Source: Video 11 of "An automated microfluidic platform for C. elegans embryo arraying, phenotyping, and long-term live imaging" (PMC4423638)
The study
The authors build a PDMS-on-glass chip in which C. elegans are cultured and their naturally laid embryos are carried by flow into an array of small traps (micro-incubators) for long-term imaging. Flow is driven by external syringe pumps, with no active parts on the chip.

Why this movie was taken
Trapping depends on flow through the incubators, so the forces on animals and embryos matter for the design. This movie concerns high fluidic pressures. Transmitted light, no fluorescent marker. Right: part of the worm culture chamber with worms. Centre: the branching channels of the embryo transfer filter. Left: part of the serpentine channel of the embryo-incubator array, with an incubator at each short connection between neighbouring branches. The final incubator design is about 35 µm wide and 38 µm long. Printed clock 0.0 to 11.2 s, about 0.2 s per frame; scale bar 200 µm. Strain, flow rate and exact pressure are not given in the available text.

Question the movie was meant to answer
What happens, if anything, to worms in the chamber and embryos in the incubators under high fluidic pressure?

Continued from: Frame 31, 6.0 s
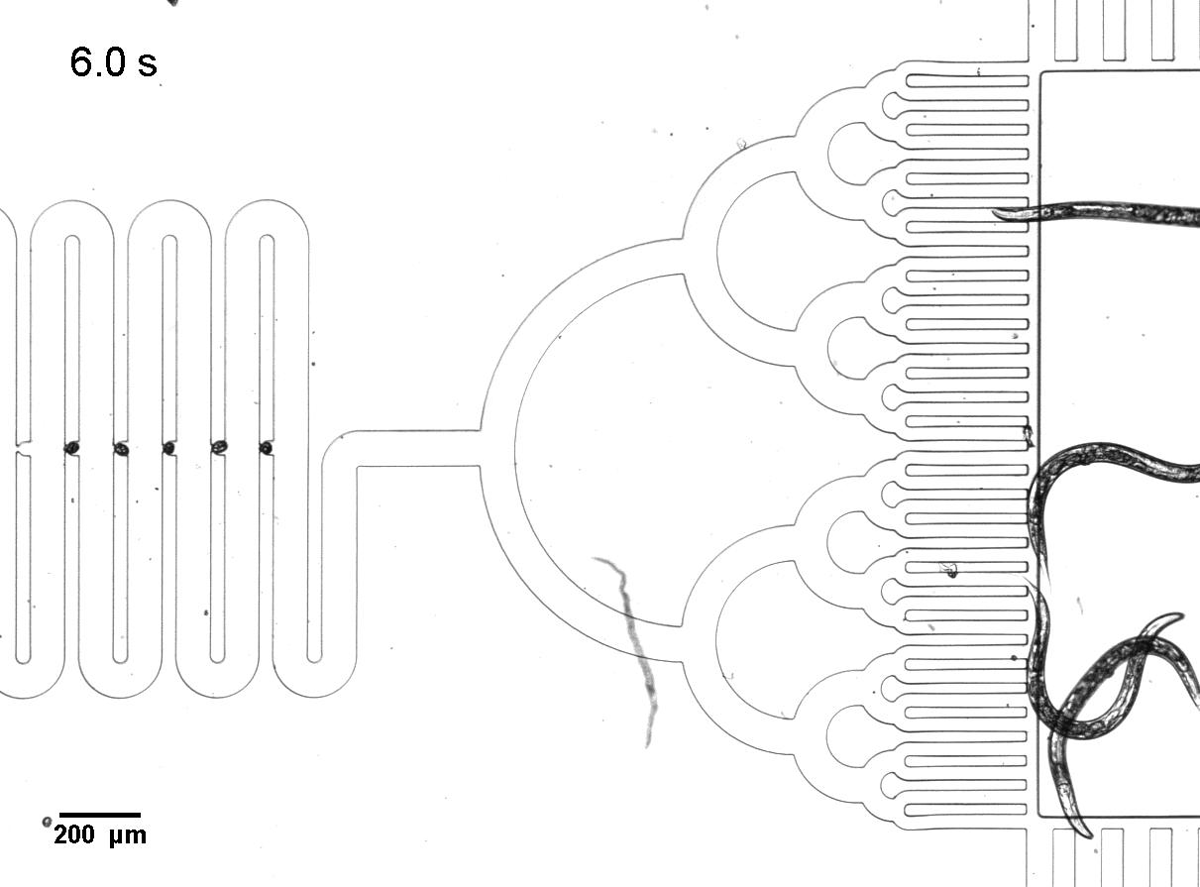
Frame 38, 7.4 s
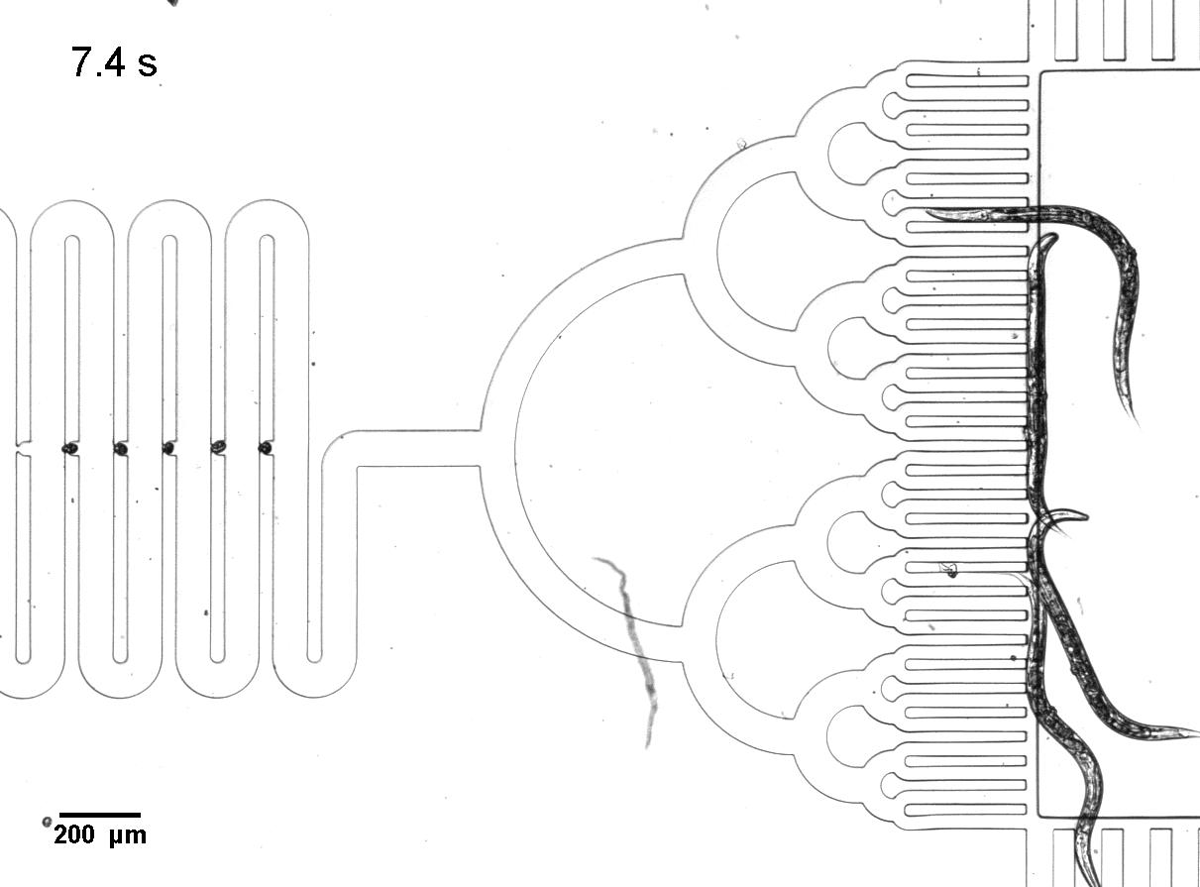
Flow is gaining on both muscle and embryos as pressure climbs. The uppermost adult's inserted head stays about 85–105 µm deep until 6.8 s, then jumps beyond 200 µm by 7.0 s and remains near 250 µm, the deepest entry yet. The body straightens in line with the channel during the jump, so its own thrust may have helped, but suction better explains its staying deep while the body bends sharply outside. The pharynx's terminal bulb lies about 150 µm behind the tip.

The second adult uncoils, then lies almost straight across many channel mouths from 7.0 s, with only its head still hooking at 7.4 s. Swimming alone would not normally keep it that straight for 0.4 s. The third keeps its threadlike tail in one channel from 6.2 s, its rear pressed to the barrier while its front bends. The fourth still curls its head away, so muscle is not overpowered.

All five embryos are still trapped, but the load is driving them into their outlets. They sit about 5–8 µm deeper than at 4.2 s, and the one furthest from the filter leads, its tip poking several micrometres out of its outlet into the next branch. The chamber walls have each bulged about 3.5 µm, so pressure has probably been rising throughout.

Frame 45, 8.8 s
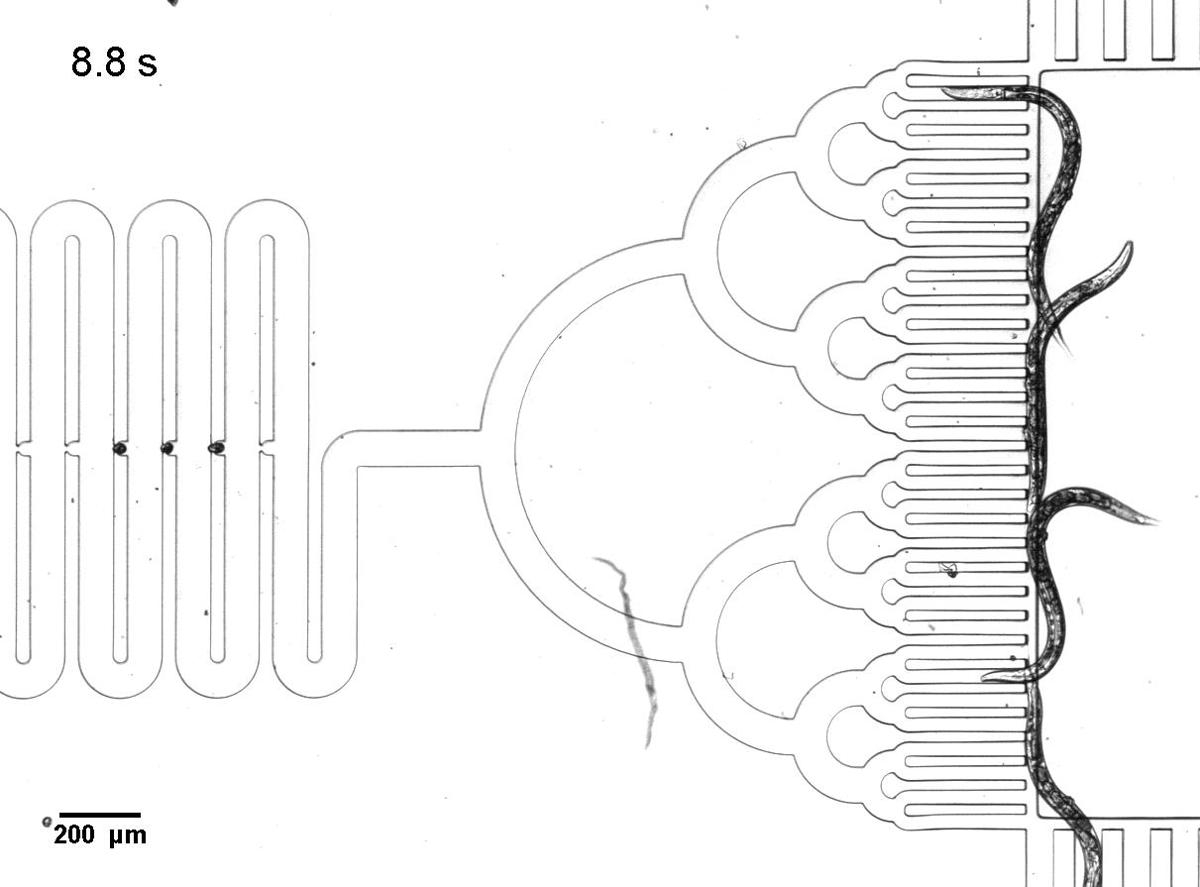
The embryo traps have now begun to fail, although the adults remain able to free themselves. The fifth embryo from the filter vanishes from its incubator between 7.4 and 7.6 s, and the one nearest the filter between 8.4 and 8.6 s; three remain. Pressure very probably squeezed each compliant egg forward through its narrow outlet, since a lodged egg bears the pressure drop across its connection. Both had crept toward the outlet for about 3–4 s, and each was poking its tip through just before it disappeared, which argues against backward escape. The passage itself falls between frames, and damage cannot be judged. The unequal timing suggests eggs differ in stiffness, size or seating. The sixth incubator stays empty, so it did not catch the freed egg. At 8.8 s the remaining three are still creeping, and the second already protrudes beyond its outlet.

The uppermost adult keeps its head deep until 8.0 s, then withdraws into a U-bend by 8.4 s and re-enters another channel to about 200 µm by 8.8 s. My earlier view that flow was gaining therefore needs tempering: muscle can still reverse deep entry even though the chamber walls, and so probably the pressure, are still moving outward. The second adult's mid and rear body stays along the barrier while its front sweeps, consistent with sustained drag. Wide midbodies still do not enter.

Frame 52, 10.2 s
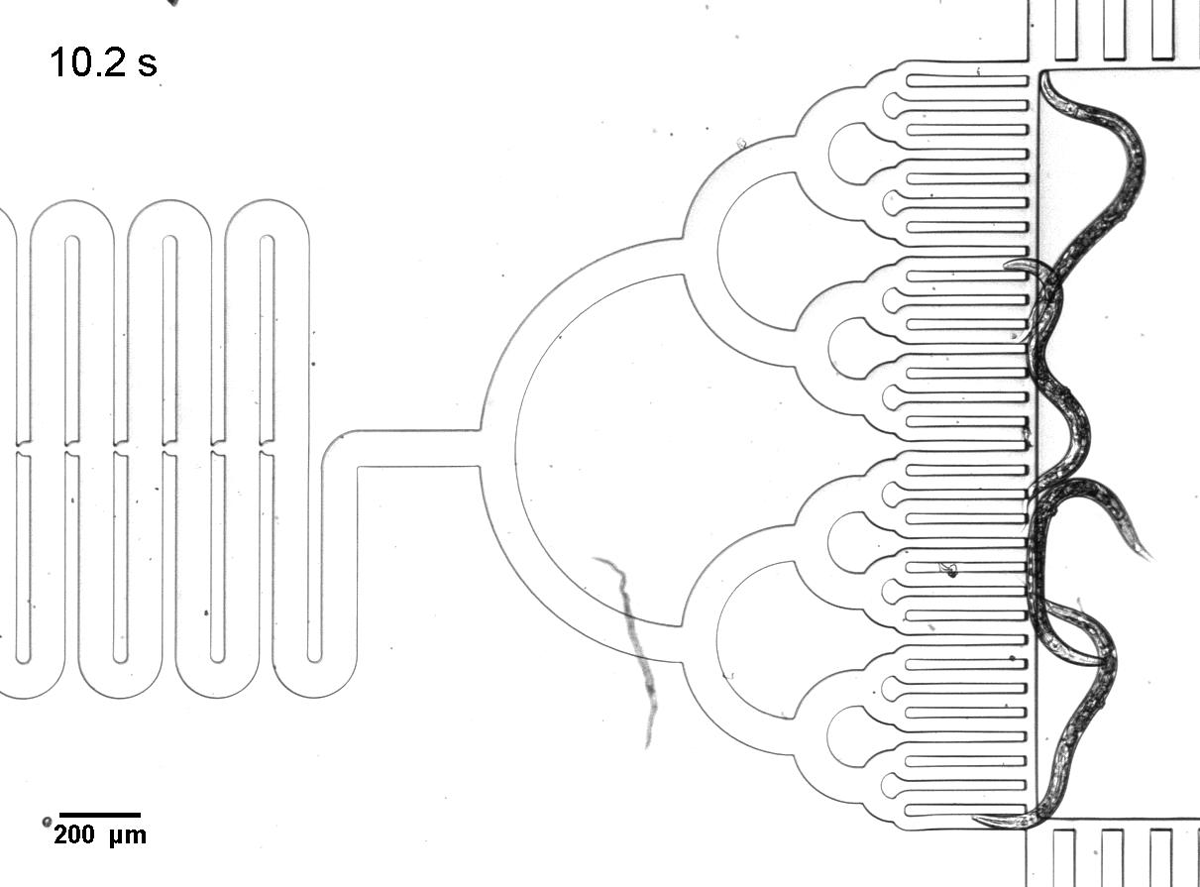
All the embryo traps have now failed. The second and third embryos from the filter disappear together between 8.8 and 9.0 s, and the fourth, the last, between 9.4 and 9.6 s. Each had crept deeper and pushed its tip beyond the outlet before it went, so squeezing forward through the outlet is very likely the route, although no passage was caught and the eggs' survival is unknown. The losses crowd together after the first because the load kept growing: the chamber walls bulge further throughout, reaching about 6–7 µm each by 10.2 s. Lost eggs could also have redirected load onto the rest. The sixth incubator never catches one.

The adults change little from 8.8 to 9.2 s: the uppermost head stays about 200 µm deep and long stretches of body lie straight along the filter, as strong drag would produce. By 9.6 s that head is free and stretched across the chamber, and several bodies then bow off the barrier. The chamber has not relaxed by then, so the animals' own bending more probably freed them than a drop in pressure. Heads or tails still enter channels, one about 130 µm at 10.2 s, but no wide midbody follows, and the adults remain visibly intact and moving.

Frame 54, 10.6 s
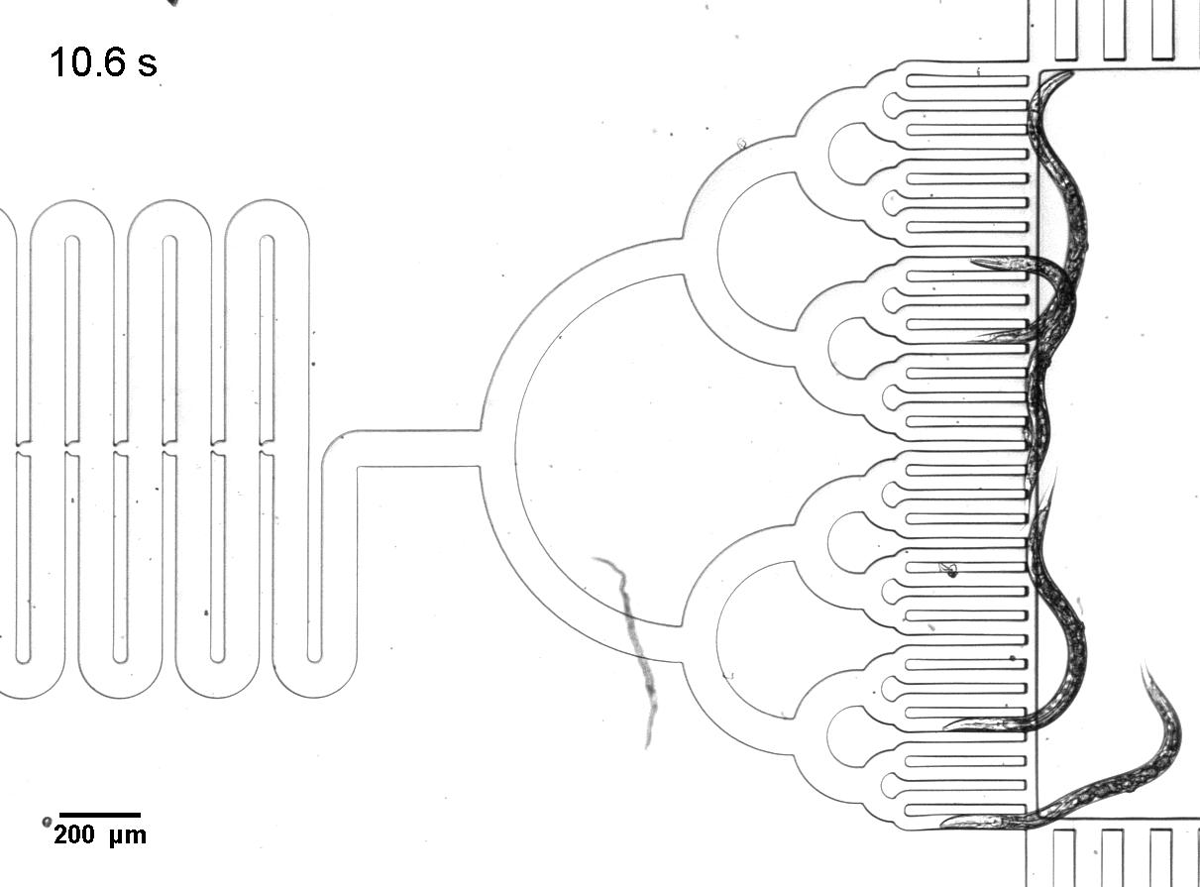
Several adults' tapered ends move inward together, probably because suction near its highest level catches ends that muscle has aimed at the channels. Between 10.4 and 10.6 s, the third animal's head goes from a channel mouth to about 210 µm inside. The lowest adult's inserted end, probably its head, deepens from about 140 to 220 µm, and the head and tail from the overlapping upper pair reach roughly 140–155 µm. Muscle helped aim them, since the third head first swung down along the barrier, but four separate bodies would be unlikely to thrust inward together by chance. No new pressure surge is evident: the chamber's bulging walls stay close to their 10.2 s extent and have begun to relax slightly. With the eggs gone, the empty incubators should also resist flow less, so flow through the filter could be strong without a further rise in pressure.

The widest midbodies still stay out, and muscle keeps working: the third animal's tail comes in from the chamber to the barrier, while the lowest adult's tail swings out into the chamber. The incubators remain empty, with no embryo recaptured.

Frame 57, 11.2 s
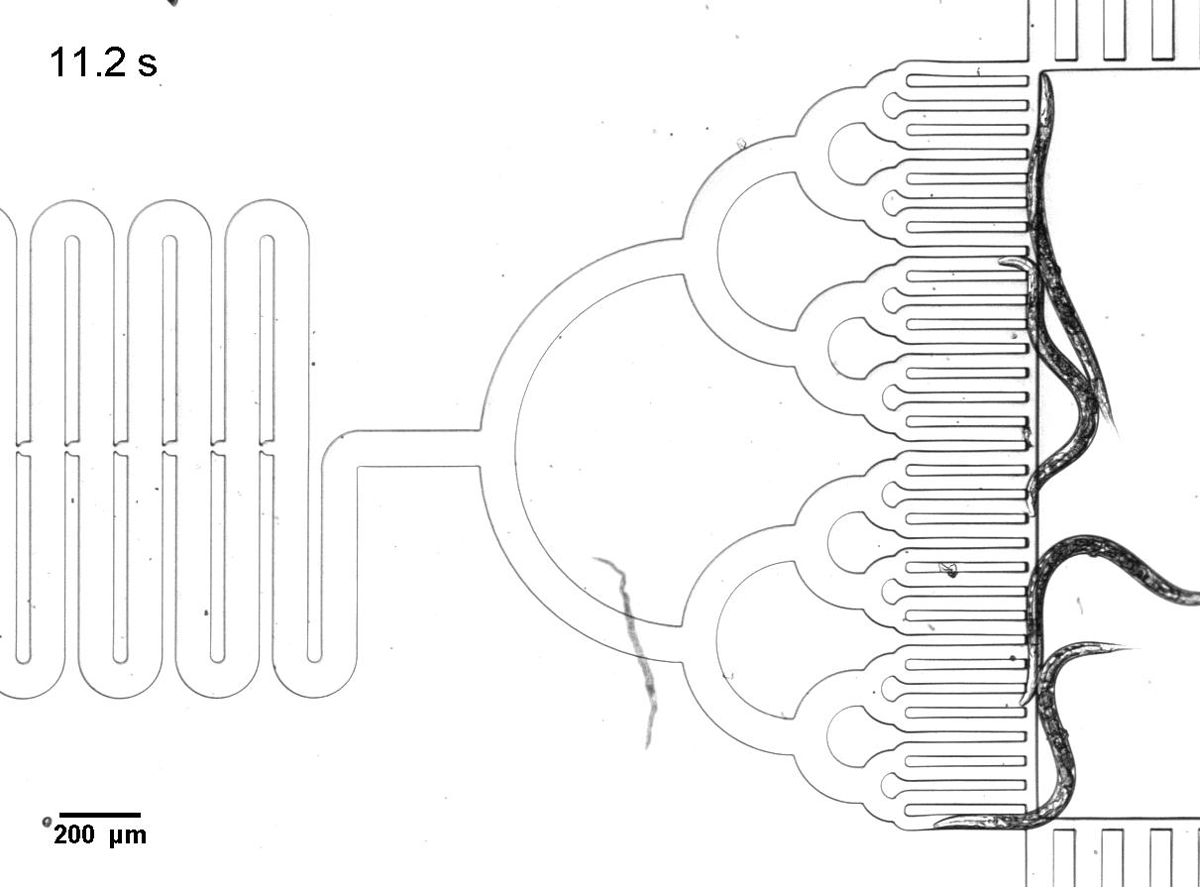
The adults' entries deepen briefly, then most animals free themselves, helped perhaps by a modest fall in pressure. The second adult's head reaches about 240 µm by 10.8 s and the third's about 235 µm. The third adult then probably backs out: between 10.8 and 11.0 s its likely vulval bump shifts some 200 µm tailward as its head retreats to about 75 µm, and the head lies at the channel mouths by 11.2 s. The second adult's head stays near 200 µm at 11.0 s, then draws back to about 70 µm. The uppermost animal's tail has left the filter by 11.0 s. This staggered release favours individual effort. The chamber walls have recovered only about 15% of their bulge since 10.2 s, so the load is easing but still high.

The lowest adult's head remains about 230 µm deep while its rear swings freely, so retention is local and the body is not paralysed.

No incubator recaptures an egg. Here high pressure cleared the traps, while the filter kept back the adults' wide midbodies and left them visibly intact; internal injury and embryo survival remain untested.

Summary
The chip sorts adult *C. elegans* from their eggs by size and stiffness. An adult is a muscular, pressurised body in a flexible cuticle. Its tapered head or tail fits the filter channels, about 34 µm wide, but the egg-bearing midbody does not. An embryo in its eggshell crosses the filter, then lodges in an incubator and carries the pressure drop there.

From 0.0 to 4.2 s the adults thrashed vigorously, reversing body bends within about 0.2 s; heads and tails entered channels and usually came free, and all five embryos held their places. From about 4.4 s the load rose: the chamber's soft walls bulged steadily outward and every embryo crept toward its outlet, by 3–4 µm at 6.0 s and 5–8 µm at 7.4 s. By 7.0 s one head lay more than 200 µm deep and a neighbour lay nearly straight along the filter. The fifth embryo from the filter was lost at 7.4–7.6 s, the first at 8.4–8.6 s, the second and third at 8.8–9.0 s, and the fourth at 9.4–9.6 s. The walls bulged most, by 6–7 µm each, near 10.2 s. Ends were drawn in together at 10.4–10.6 s, after which most adults largely withdrew as the walls relaxed by about 15%. At 11.2 s one head remained deep, and all the incubators were empty.

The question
The movie answers most of this. Embryos are driven out of their incubators: they creep toward the narrow outlets from about 4.4 s, push their tips through, and are lost between 7.4 and 9.6 s, leaving none at 11.2 s. Forward squeezing through the outlet is therefore very likely, although no frame catches a passage and eggshell damage is unknown. Adults have heads or tails drawn or driven into the filter, clearly at 7.0–8.0 and 10.6–11.2 s, but no widest midbody is seen passing. They keep bending and look intact, although internal injury and later survival were not tested. Bulging walls show pressure rising and then easing slightly, but its value is not given, so no threshold can be set, and drag on the adults cannot be cleanly separated from swimming.

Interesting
First, the embryos crept in together but yielded up to about 2 s apart and out of trap order. Egg stiffness, developmental stage, orientation or trap shape may differ. The order is clear, the cause a guess. Staged embryos could be loaded under a measured pressure ramp, filmed at high speed, then scored for eggshell permeability and hatching.

Second, the third adult probably backed out of its channel at 10.8–11.0 s. This could be touch-evoked reversal, or passive release as pressure eased slightly. Confidence is low. In other work gentle body touch needs the MEC-4 channel, and nose-touch sensing by the ASH neurons depends on OSM-9 (PMC3145979). Comparing wild type with *mec-4* and *osm-9* mutants, while tracking flow with beads, would help separate these.

Third, adults lay unusually straight along the filter around 7.0–9.2 s, then bent again by 9.6–10.2 s while the walls were still bulging further. Drag may have pinned them, but falling pressure cannot explain the recovery, so a brief pause in swimming or a chance change in how each body met the flow is also possible. I hold no strong preference. Muscle calcium imaging during controlled flow steps would show whether contraction waves continued.

